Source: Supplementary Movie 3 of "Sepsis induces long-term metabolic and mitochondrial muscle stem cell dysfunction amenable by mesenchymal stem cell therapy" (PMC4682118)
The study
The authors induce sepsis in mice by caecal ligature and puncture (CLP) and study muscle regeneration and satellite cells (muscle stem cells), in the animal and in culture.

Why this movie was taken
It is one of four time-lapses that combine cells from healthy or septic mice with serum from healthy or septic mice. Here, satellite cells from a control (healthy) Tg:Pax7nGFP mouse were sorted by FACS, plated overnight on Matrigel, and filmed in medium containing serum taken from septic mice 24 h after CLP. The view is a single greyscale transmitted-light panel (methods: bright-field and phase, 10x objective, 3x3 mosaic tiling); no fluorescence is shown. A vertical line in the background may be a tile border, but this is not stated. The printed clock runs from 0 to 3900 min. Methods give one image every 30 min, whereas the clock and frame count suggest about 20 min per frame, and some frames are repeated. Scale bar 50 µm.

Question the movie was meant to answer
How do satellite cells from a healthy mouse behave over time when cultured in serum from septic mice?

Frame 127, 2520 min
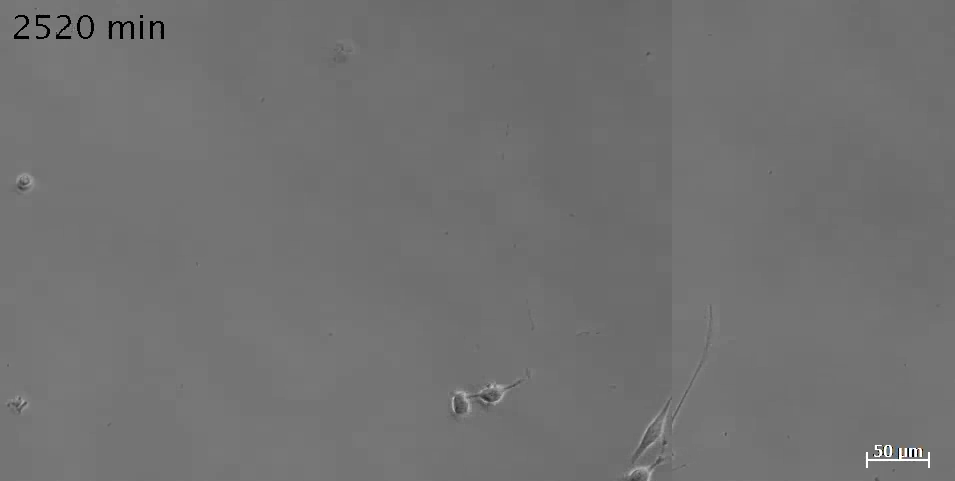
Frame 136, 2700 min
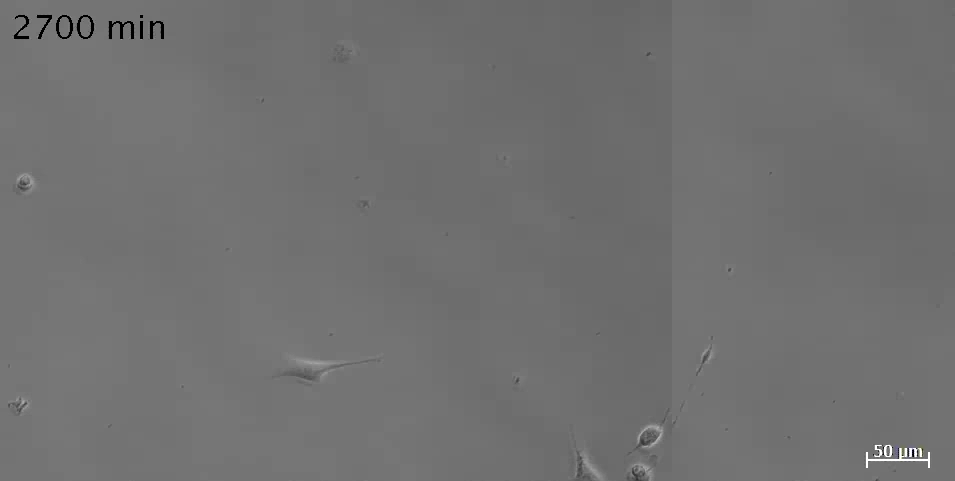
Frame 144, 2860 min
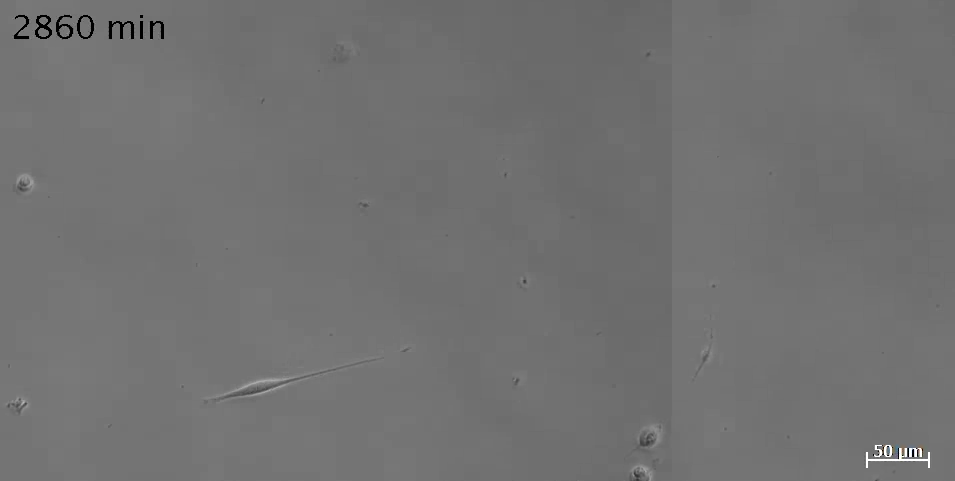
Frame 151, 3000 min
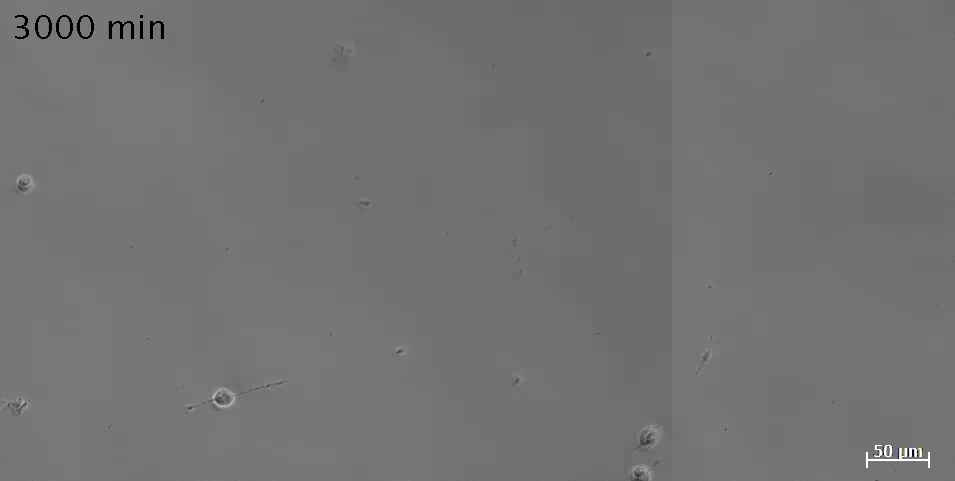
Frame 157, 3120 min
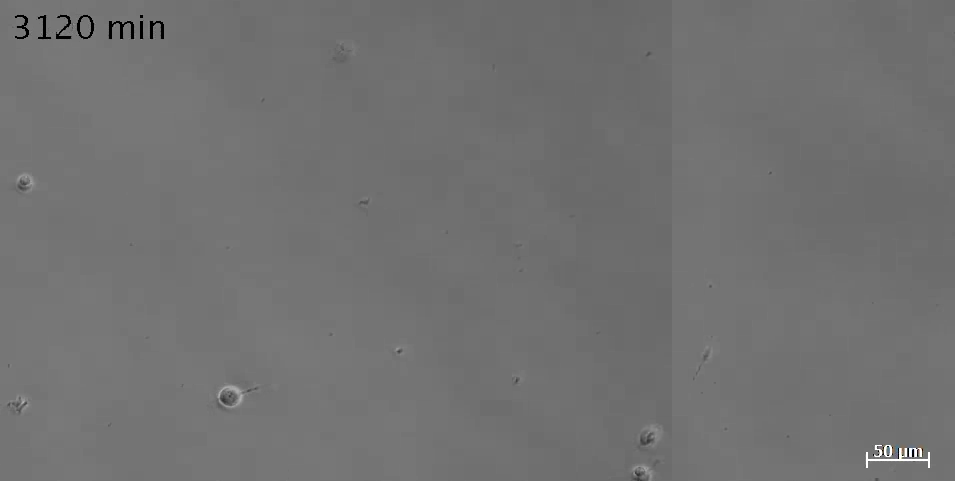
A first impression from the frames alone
Three cells from two separate mitoses respread, then round permanently at a similar age rather than at the same clock time. Seen: the 2280 min pair respreads, rounds from about 2560-2600 min (roughly 5 h after birth) and never recovers. The daughter born at about 2500 min migrates, then rounds at about 2900 min (roughly 7 h after birth) and never recovers. All three divided or moved normally shortly before. Inference: the failures are about 5 h apart on the clock but closer when aligned to birth, which hints at a post-mitotic delay. Possible causes are damage carried through mitosis, failure to complete G1 entry, or loss of a survival or adhesion signal after division. Falling medium or serum quality, or imaging dose, remains possible. Earlier divisions in the same serum produced cells that survived at least to their next division.

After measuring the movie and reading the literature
Three newborn muscle stem cells die after dividing
In one film of muscle stem cells, labelled as healthy cells in serum from septic mice, three of four newborn cells from two late divisions rounded up for good about 3-7 hours after birth, but two divisions are too few to say whether time since division or time in the dish set the moment.

Whether these cells die by time since division or by time in the dish cannot be tested in this film: every cell in view during the deaths was newborn, and there are only two mitoses.

The deaths themselves are seen, insofar as permanent rounding and loss of phase halo mean death. Of four newborns, three round for good and one leaves the field still spread at ~220 min of age. Sisters A and B are born at ~2280 min. A spreads and rounds at ~2560 min; B spreads only partly and is compact again by ~2480-2560 min. C, born at ~2500 min, migrates, stretches, sheds its trailing process and rounds at ~2880-2900 min. The halo falls abruptly at ~2700 (B), ~2760 (A) and ~3240 min (C), and none recovers.

The 'similar age' is weak. Rounding begins at ages of ~200-280, ~280 and ~380-400 min, and collapse at ~420, ~480 and ~740 min. Births lie 220 min apart, so age looks the better alignment whenever C rounds more than 110 min after A. If C's time has nothing to do with its birth, this still happens in 65-92% of simulations for onset and 40-78% for collapse. Against my reading, a single constant clock hazard gives it in only 28-45%, and a 320-min gap in 7-34%; a sharp common event is therefore unlikely.

A universal age timer is refuted: two of two fully followed earlier newborns passed 7 h and divided, four of four with links that cross the field edge. As a difference in rate this is weak (p=0.10 by strict cell count or by mitosis).

In the other movies, two of two daughters in Movie 2 live. Movie 1 mostly shows living daughters by eye, without a count, and one newborn pair there also failed. In Movie 4 one cell rounds for good with no division in the film before it. Recent division in view is thus not needed for this ending, at least in cells captioned septic.

Serum identity is uncertain: Figure 2i and 2j show the fields of Movies 2 and 3 under exchanged labels. Cell speeds favour the movie captions, by inference.

The source paper reports poor division, few survivors and apoptosis, not death timed from mitosis. Sister-correlated death is known in leukaemia cells. I favour late death in a sparse culture (~60%) over a late post-mitotic vulnerability (~25%). Cause and any role of septic serum remain untested.

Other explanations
(a) Late post-mitotic or early-G1 vulnerability: ~25%. For: 3 of 3 newborns with known fate died, none in mitosis. Against: 2 mitoses only; 2 of 2 (4 of 4 with inferred links) earlier newborns lived; collapse ages spread from 420 to 740 min. Mechanism untested.
(b) Imaging dose or whole-chamber failure: ~6%. Against: dividing or living cells to 3900 min in Movies 1 and 2, if dose was the same.
(c) Contact or local toxicity: ~5%. Against: C's sister touched the rounded pair and left still spread; C died ~400 px away.
(d) Reversible or quiescent rounding: ~4%. Against: halo-less granular remains unchanged for ~11-20 h.
Caveat on serum: by eye, Fig. 2i (healthy cells/septic serum) is the field of Movie 2 and Fig. 2j (septic cells/healthy serum) is the field of Movie 3, against the movie captions. Movie 3 cells moved at 34-43 um/h and Movie 2 cells at 4-9 um/h (one or two cells each). With Fig. 2l this suggests that the panels rather than the movies are swapped; inference, and it assumes that Fig. 2l is labelled correctly.

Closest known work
PMC6303304 (opened, passages): nearest. In time-lapse of leukaemia cells, sister cells' times to death are strongly correlated, and under vincristine time to death depends on cell-cycle position. Same: sisters dying close together, death related to cycle position. Differs: cell type, drug, hundreds of cells. Left as new here: only the setting (satellite cells, septic-serum label) and one sister pair plus one further cell.
PMC4682118 (opened): the source; satellite cell loss and reduced division, no timing from mitosis.
Search abstracts only, not opened: PMC8505846 (sepsis/LPS lowers PLK1-AKT signalling, less myoblast proliferation, more apoptosis); PMC6687435 (Plk1 loss arrests muscle stem cells in M phase; here mitosis completes); PMC11735404 (DNA-damaged cells dying during or after division); PMC3157006 (satellite cell division time-lapse).

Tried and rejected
Repeated frames as the cause: rejected. Universal age timer: refuted by earlier newborns that lived. Sharp common clock event: disfavoured. Persistent-round-object detector: finds the known deaths in the main movie and Movie 4, two candidates in Movie 1 and none in Movie 2, although a round cell seen there by eye was missed, so it is not sensitive enough for a rate. Pixel match of figure to movie: not possible, figure not readable in the sandbox; match is by eye.

